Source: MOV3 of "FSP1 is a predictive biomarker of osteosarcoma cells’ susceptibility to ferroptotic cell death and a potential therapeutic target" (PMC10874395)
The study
The authors compare three human osteosarcoma cell lines, U2OS, MG63 and HOS, in culture. They ask how the lines differ in their response to ferroptosis, an iron-dependent form of cell death, and whether this is related to mesenchymal features such as migration and invasion.

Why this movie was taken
It is one of six movies (MOV1 to MOV6) of the scratch wound assay. Cells were grown to full confluence, the layer was scratched with a p200 pipette tip, and the gap was filmed on a THUNDER 3D Cell Imager. The assay compares untreated lines; no drug is mentioned. The file does not name the line: MG63 is likely if the movies come in pairs in the order U2OS, MG63, HOS, but this is unsure. Single greyscale transmitted-light view, with no fluorescent marker, clock or scale bar; black side bars are padding. The paper states 24 h of recording at 30 min intervals, but this file has only 16 frames, so its interval and total time are uncertain.

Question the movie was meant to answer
How do the cells at the edges of the scratch behave over time, and how much of the cell-free area do they cover?

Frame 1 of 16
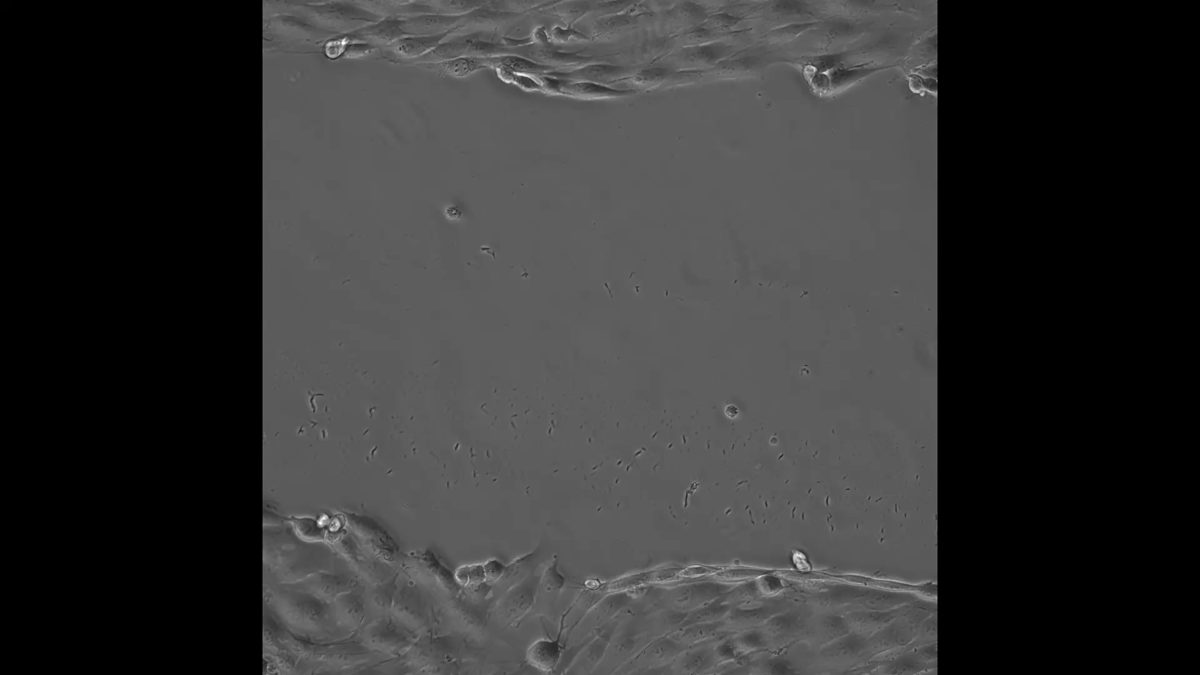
Two sheets of human osteosarcoma cells, mesenchymal tumour cells of bone origin, face each other across a strip the pipette tip has just stripped bare. Within each sheet the cells are flattened and mostly spindle-shaped, packed edge to edge, so neighbours restrict one another's movement. Scratching removes that contact on one side. In other cultured cells, freed edges typically respond with Rac- and Arp2/3-driven actin protrusion, new integrin adhesions and myosin-powered pulling of the cell body. Mesenchymal cells often advance loosely or singly rather than as a tight epithelial sheet. The assay asks how these untreated cells do so, and how much ground they cover; proliferation could also contribute.

At present the system looks freshly wounded and hardly polarised. Cells along the upper edge still lie mostly parallel to the wound, and part of the lower edge is drawn into a taut, thick-looking bundle, probably peeled or recoiled by the tip. Few broad lamellipodia reach into the gap. Bright, rounded cells at both margins are probably damaged or partly detached, though shape alone cannot exclude mitosis. The short dark marks on the bare substrate, densest near the lower sheet, may be adhesion remnants torn from removed cells.

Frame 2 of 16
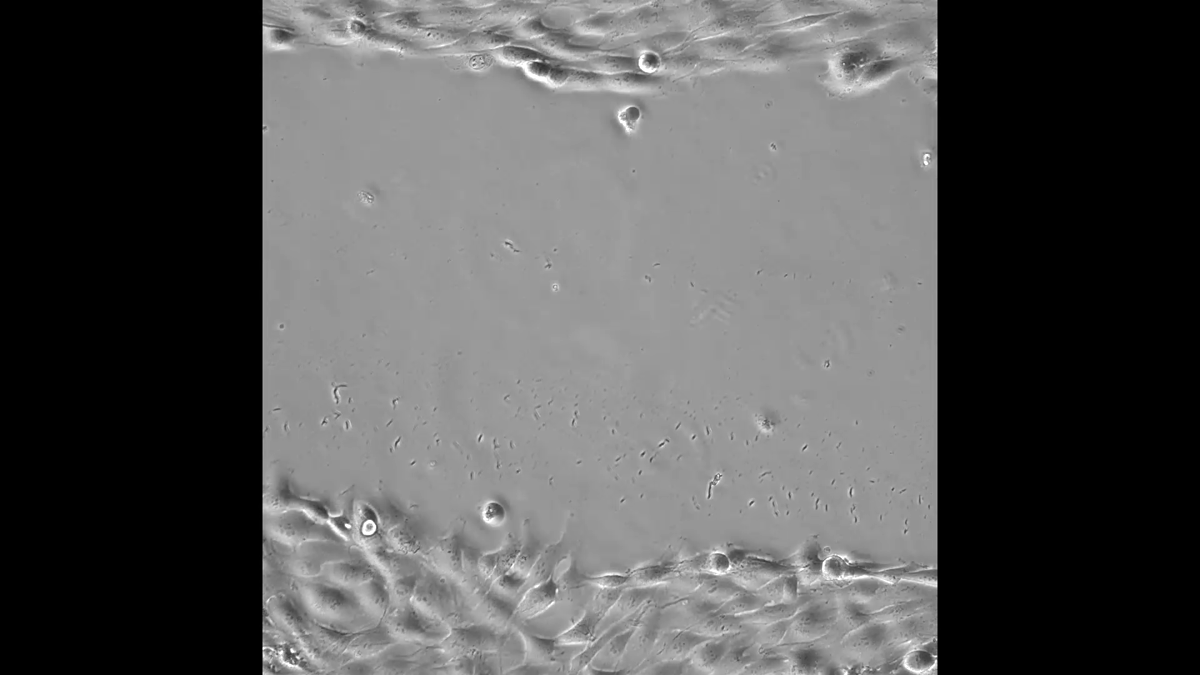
The cells on the lower margin have begun to polarise into the gap, while the upper sheet is still mostly waiting. Where the lower edge was blunt and folded, cells now send out thin, pointed processes roughly perpendicular to the wound. The smooth bundle beside them has become irregular, with low protrusions along its free side, so the recoiled cells are probably re-attaching and spreading. Actin-driven protrusion onto new adhesions would explain both, though neither is labelled here.

Measured against the dark marks, which shift together with the field, net advance is small and almost confined to the lower side, about 3% of the gap width; early gain may be spreading rather than migration. Their fixed pattern shows they are stuck to the dish, consistent with adhesion remnants or scratches in the plastic. On the upper edge, cells still lie parallel to the wound, but a clump near one end has flattened.

The row of round cells at the notch in the lower edge is replaced by spread, granular cells, so these probably survived the tip and re-attached. Other round cells stay perched on the lower edge and bundle, and single ones now sit in the gap near both margins, probably detached or dying rather than migrating.

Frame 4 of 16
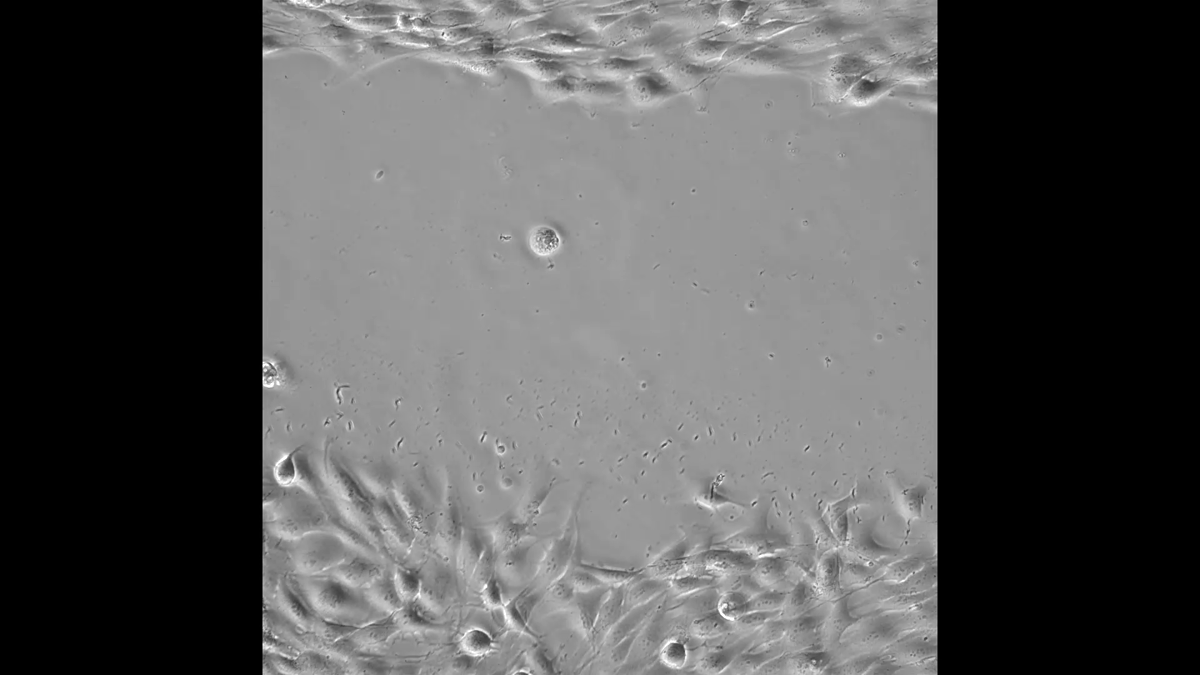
The lower sheet has gone from probing to migrating, with the leading cells turning their long axes into the gap. Opposite the stuck marks, which have not moved, one flank changes quickly: its blunt, folded edge becomes a fan of parallel spindles by frame 3, then gains little further ground. On the other flank the taut bundle has broken up into separate spread cells, supporting re-attachment. One cell there has pulled almost free into the marks, a loose, mesenchymal style of advance. Rac-driven protrusion with myosin traction probably powers this. Between the flanks, a smooth, concave edge with cells lying along it lags, perhaps held by contractile tension.

The upper sheet responds later: thin lamellae with small pointed attachments now extend from its margin, while the cell bodies stay mostly parallel to the wound, so its gain is mainly spreading.

Round cells in the gap change position haphazardly between frames, as floating cells would. At the outer end of the fan, a leader that was an elongated spindle in frame 3 has rounded up by frame 4 while still joined to the sheet. It and the new round cells inside the lower sheet could be mitotic, but no division is visible yet.

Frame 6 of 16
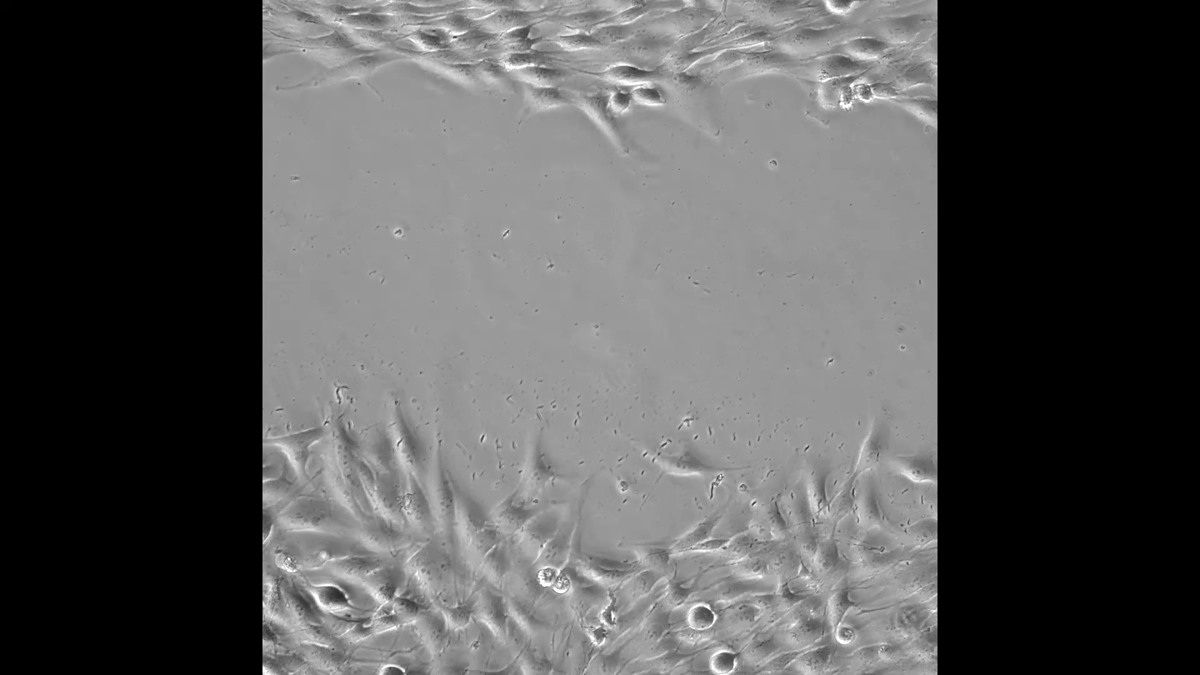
The lower sheet keeps advancing through elongated leader cells, while the upper sheet now begins to commit cells to the gap. Spindles on both lower flanks have pushed their tips well in among the stuck marks. The fan that had seemed to stall is moving again, and marks remain visible where cells now lie, so these do not block migration. Actin-driven protrusion and rearward traction probably alternate in each leader. The loose cell has now lengthened, clear of the sheet, but it lies largely along the wound: without neighbours on one side to orient it, its polarity may be less biased toward open space. The concave edge still lags.

The fan leader that had rounded up becomes a blebbed pair in frame 5, and branched, spread cells occupy its site by frame 6. That order, round, double, then spread, favours division at the very front of the sheet over death, although no nucleus is marked.

On the upper margin, pointed lobes appear first, then one cell swings its whole axis into the gap, beyond simple spreading. Two compact cells beside it could be daughters, and the blebbed pair farther along could be dividing or dying; no cleavage is seen. Most of the gap remains open, and the large round cell has gone, supporting floating.

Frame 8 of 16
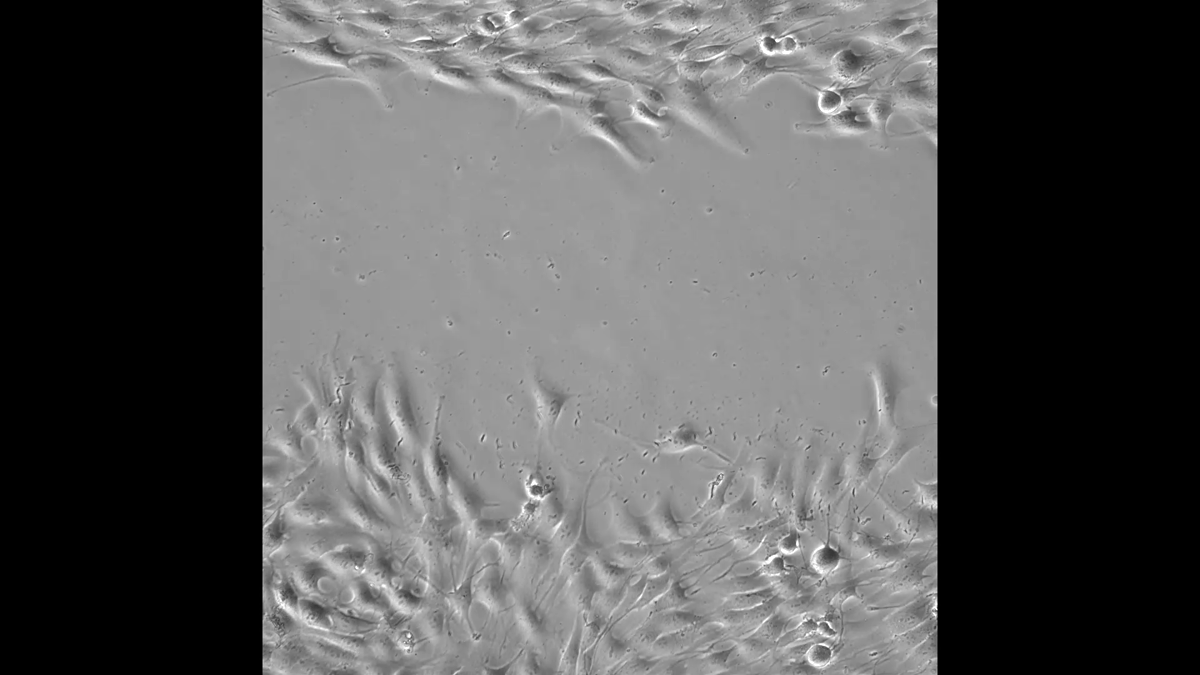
The lower sheet is now advancing along most of its length, because the concave edge that lagged has joined in. It still ran smoothly along the wound in frame 7; by now its cells extend blunt lobes into the gap, so whatever held it has probably relaxed. On both flanks, leaders have moved whole bodies past stuck marks that stay put, showing migration as well as stretching. One leader trails a long, thin tail, as expected when the front pulls ahead of rear release; since frame 6 its body has moved about an eighth of the original gap width. The loose cell has covered only about half that distance, roughly keeping pace with the average edge, as its arms lengthen along the wound.

On the upper margin a second spindle has turned into the gap beside the first, but this front still trails.

The blebbed pair there flattened into compact, attached cells by frame 7, which favours division over death. Round cells and doublets elsewhere come and go between frames, as brief mitoses would, so proliferation may help supply the sheets. The new blebbed cells by the trailing tail could be dividing or dying.

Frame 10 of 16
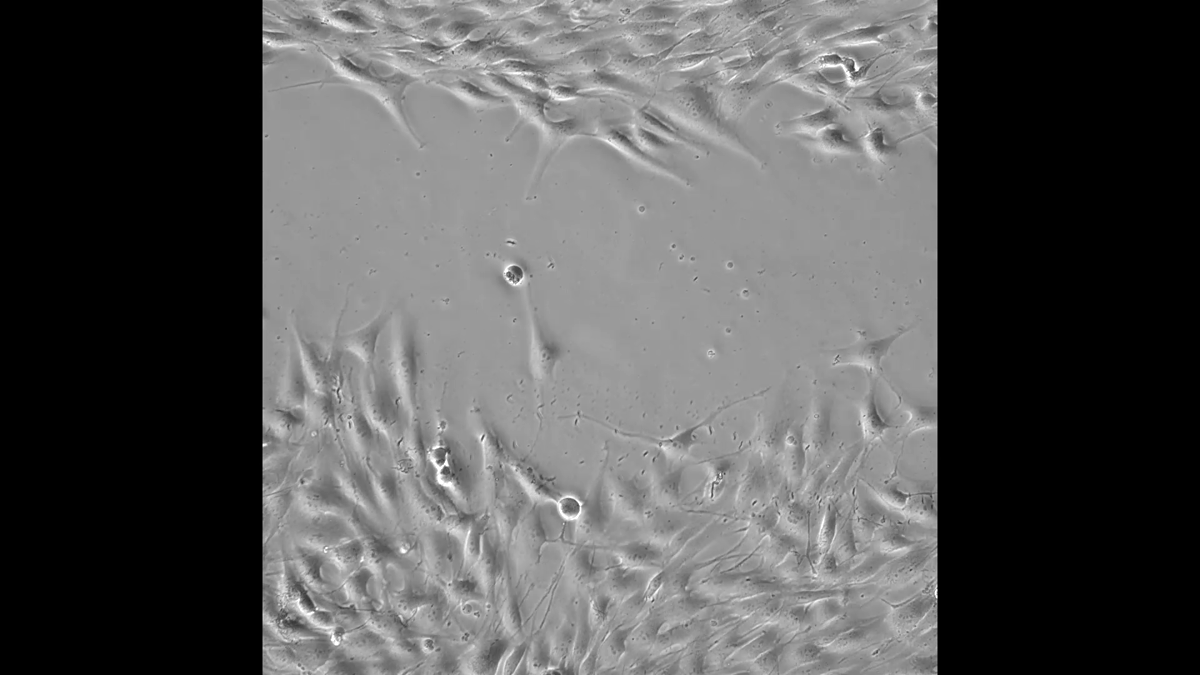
Both fronts are now advancing while some edge cells probably divide. On the lower side, the fan's leaders carry their bodies past the stuck marks. The leader with the long tail has moved farther ahead, and its thinning rear reaches less convincingly to the sheet, so it is nearly a lone migrator. The opposite flank's leader swaps its single front for a branched one, perhaps competing protrusions. The loose cell now makes no net headway and mostly lengthens along the wound, and the sheet is catching up with it.

The upper margin is recruiting more cells: a long new process reaches into the gap by frame 10 and older spindles extend modestly, but it still trails.

One lower leader, an attached spindle in frame 9, is a rounded doublet by frame 10, with a thin fibre left where its tip lay. That favours mitosis, which would briefly halt its migration, though death is not excluded: interphase cells that lose adhesion also round up and leave such fibres (PMC10165398). Spread cells occupy the site of the earlier blebbed cells, but their lineage is unclear. The granular round cell at the tip of the tailed leader was not there in frame 9 and is probably floating.

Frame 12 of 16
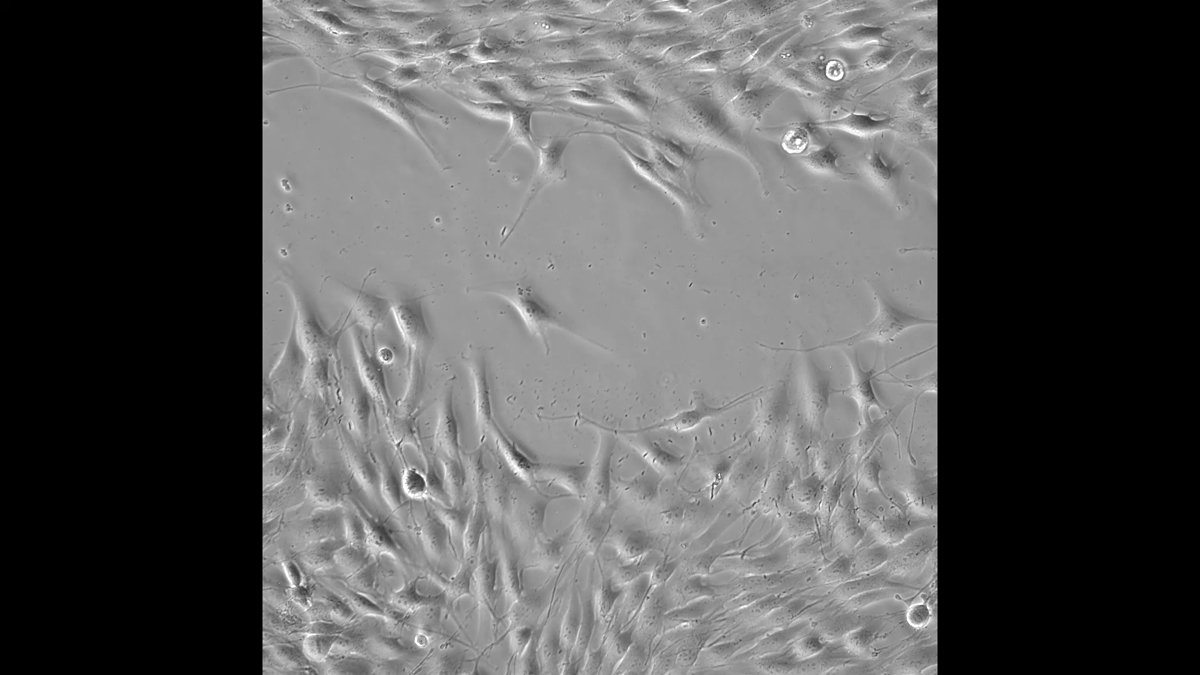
Both fronts keep closing, with rear release and probable cell division now visible. The long-tailed lower leader sprouts a side process by frame 11, when its tail no longer reaches the sheet but still meets the outstretched arm of the loose cell. By frame 12 the body has moved ahead, the tail has shortened to a stub and the cell has turned obliquely, fully alone. Myosin contraction and adhesion turnover probably freed the rear, while competing protrusions changed its heading.

The rounded leader doublet is replaced by two spread, adjacent cells in frame 11, strengthening the case for mitosis; such daughters could soon resume migration. Elsewhere on the lower front, fan cells bring their bodies up behind the tips, but the branched leader extends mainly along the wound.

On the upper margin, one spindle carries both body and tip forward, nearing the lone cell, so the gap is locally almost bridged. The gap's granular round cell has vanished, as floating would predict; new granular round cells near the upper edge may be detached or dying.

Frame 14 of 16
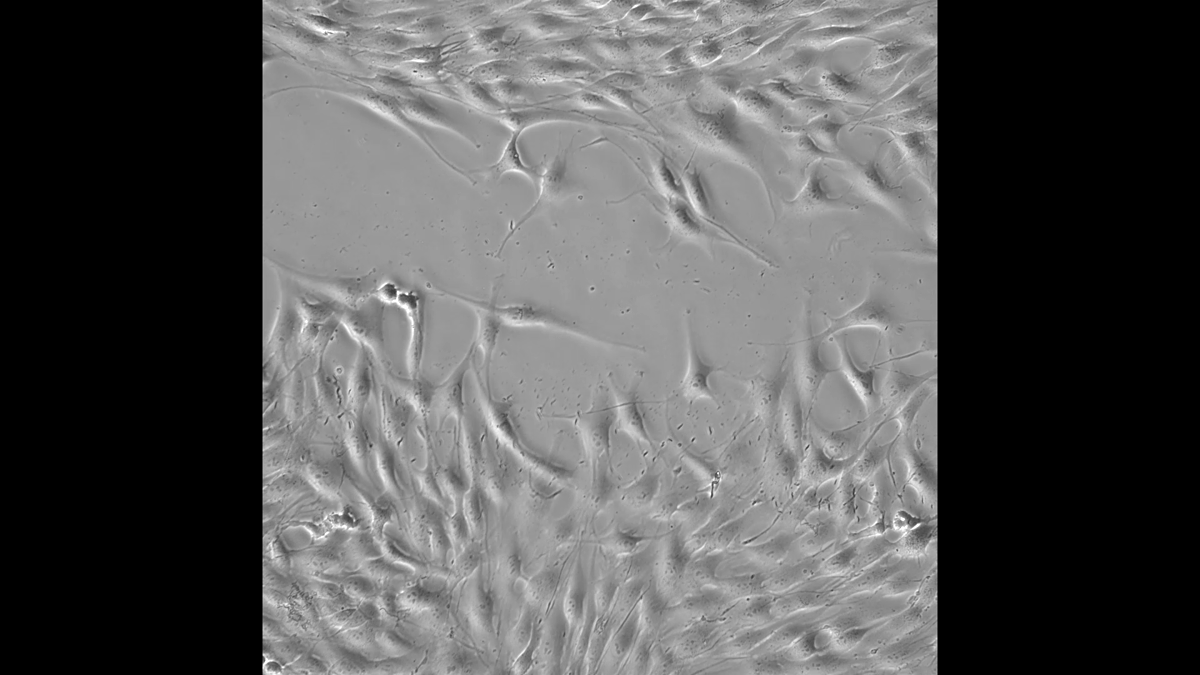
The migrating cells are re-aiming as well as advancing, and contact with the sheet is catching up with the strays. The loose lower cell, long stretched along the wound, contracts into a compact body by frame 13, then sends one pointed process straight into the gap. A thin strand left along its former arm suggests retraction, with Rac activity probably refocused at a new front. The fully lone cell does the reverse: it straightens along the wound with little net advance, while a fan cell extends up to its flank, nearly meeting the upper spindle's tip.

The upper margin now contributes more: a cluster of cells brings its bodies forward behind a long process, and neighbours on that flank spread into the gap.

Rounding continues. One sheet cell rounds with retraction fibres by frame 13; spread cells and a blebbed mass lie near its site in frame 14, so division and death both remain possible. A fan leader has likewise collapsed into a blebbed doublet, pausing its advance. The granular round cells came and went, fitting detached cells.

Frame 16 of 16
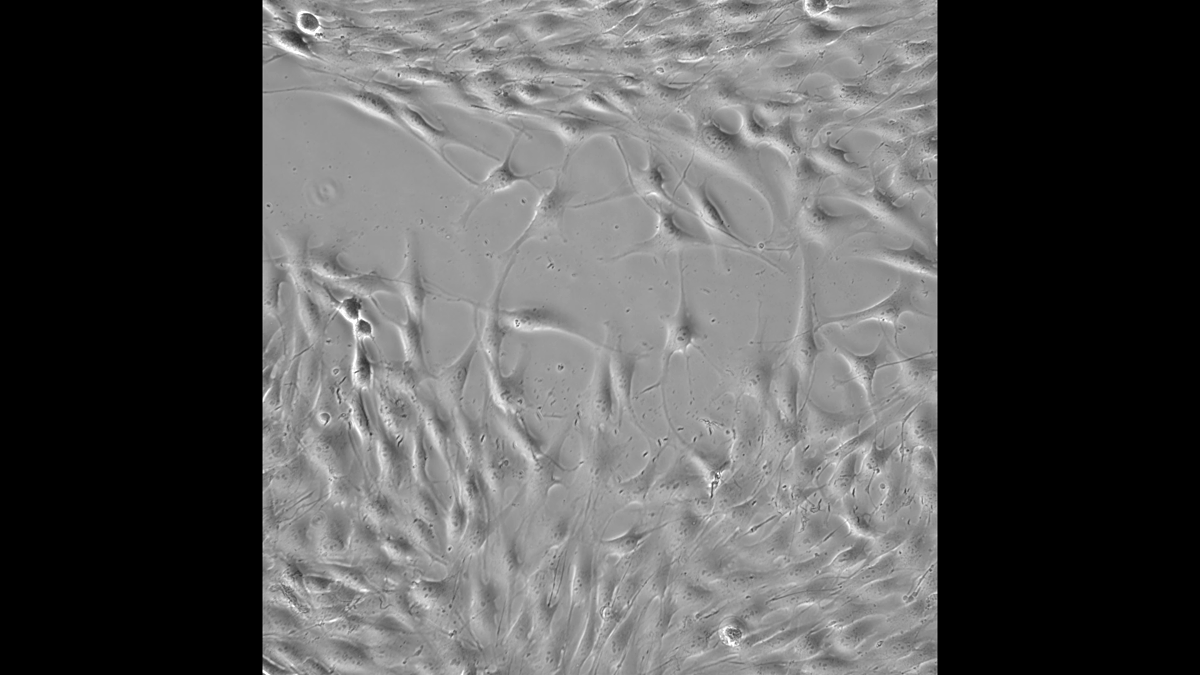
The two fronts have made contact, turning the strip into a net of cell-lined openings. By frame 15 a fan cell's tip meets the upper spindle's tip, and by frame 16 they form a continuous bridge. The formerly loose cell carries its body toward the upper cluster, its tip now touching or nearly touching it while a thin tail trails back to the sheet; another lower spindle reaches across on the far flank. The lone cell shortens its leading arm and sheet cells reach it. Contact inhibition may now slow these leaders, but the movie ends too soon to tell.

The collapsed fan leader and both blebbed masses in the sheet give way to spread cells by frame 15, favouring division over death, though detachment remains possible; a neighbouring leader has since rounded into a new doublet.

At the end cells cover about three-quarters of the original gap: one stretch stays wide open where the upper margin, still lying along the wound, hardly moved. Closure came mostly from loose, individual migration led by the lower sheet, whose edge made about two-thirds of the combined advance, with division probably adding cells.

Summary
Osteosarcoma cells crowded into a sheet lose their neighbours on one side when the layer is scratched, then polarise, crawl into the space and stop being separated once they touch. Actin protrusion, new adhesions and myosin-driven rear release probably power this, though none is labelled. The file's frame interval is uncertain, so times are frame numbers. In frames 1 to 4 the lower edge re-spreads and turns into spindle-shaped leaders, while the upper cells mainly spread along the wound. In frames 4 to 6 a leader at the front rounds, doubles and is replaced by spread cells, as division would produce. By frames 6 to 8 whole cell bodies pass the marks fixed to the dish, the lagging part of the lower edge joins in, and the upper sheet commits its first spindles. In frames 10 to 14 a leader releases its tail and stands alone, another cell re-aims into the gap, and more cells round up. By frames 15 to 16 opposing cells meet, and bridges divide the gap into smaller openings.

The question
The movie answers the question for this field. Cells advance as loose, elongated individuals and streams rather than a smooth sheet; the lower edge starts first and makes about two-thirds of the combined advance. Cells cover about three-quarters of the original cell-free area by frame 16 (72 to 82% depending on where the thin cell edges are drawn), at a nearly steady 5% of it per frame, but do not close it. The largest opening lies beside the stretch of upper margin that moved least. A rate in real units needs a reliable interval and scale, and rounded cells suggest division contributes as well as migration. Among the companion recordings, MOV4 looks alike and also reaches about three-quarters; MOV1 and MOV2 show cobblestone cells with smooth fronts and a clearly open gap (just over half covered in MOV1), and MOV5 and MOV6 close fully. The files do not name the lines, so this alone cannot rank them.

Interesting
First, the two edges respond unequally, and cell orientation may be why. Upper cells lie within about 15 degrees of the wound line, cells on the faster lower flank at about 30 to 40. In MOV4 the roles swap: steeply angled upper cells lead in the early and middle frames and the parallel lower edge lags, although the stuck marks again lie near the lower edge. That argues against the marks as the cause; different damage remains possible. I am confident of the asymmetry, only moderately sure of the cause, from two fields. Scratching aligned cultures parallel and perpendicular to their axis, beside barrier-made gaps, would test it.

Second, separated cells may lose direction. The tailed leader moved about 5% of the gap width per frame in frames 6 to 12, while its tail linked it to other cells for most of that time, then made no net advance once free. The loose cell nearly stalled in frames 8 to 12, and advanced faster than the mean edge after sheet cells reached it. In neural crest, N-cadherin contacts bias Rac activity toward the free edge, and isolated cells lack this polarity (PMC2913244). It is tentative here: two cells, and the lone one did not restart when touched in frame 14, when an opposing tip may have blocked it. Tracking many lone and attached cells, with N-cadherin blocked, would test it.

Third, some leaders round up and are replaced by spread cells (frames 4 to 6, 9 to 11 and 14 to 15). Division at the front probably pauses migration yet adds cells; I am moderately sure, as death or detachment could mimic some cases. A histone reporter, a death dye and a proliferation block would separate these.

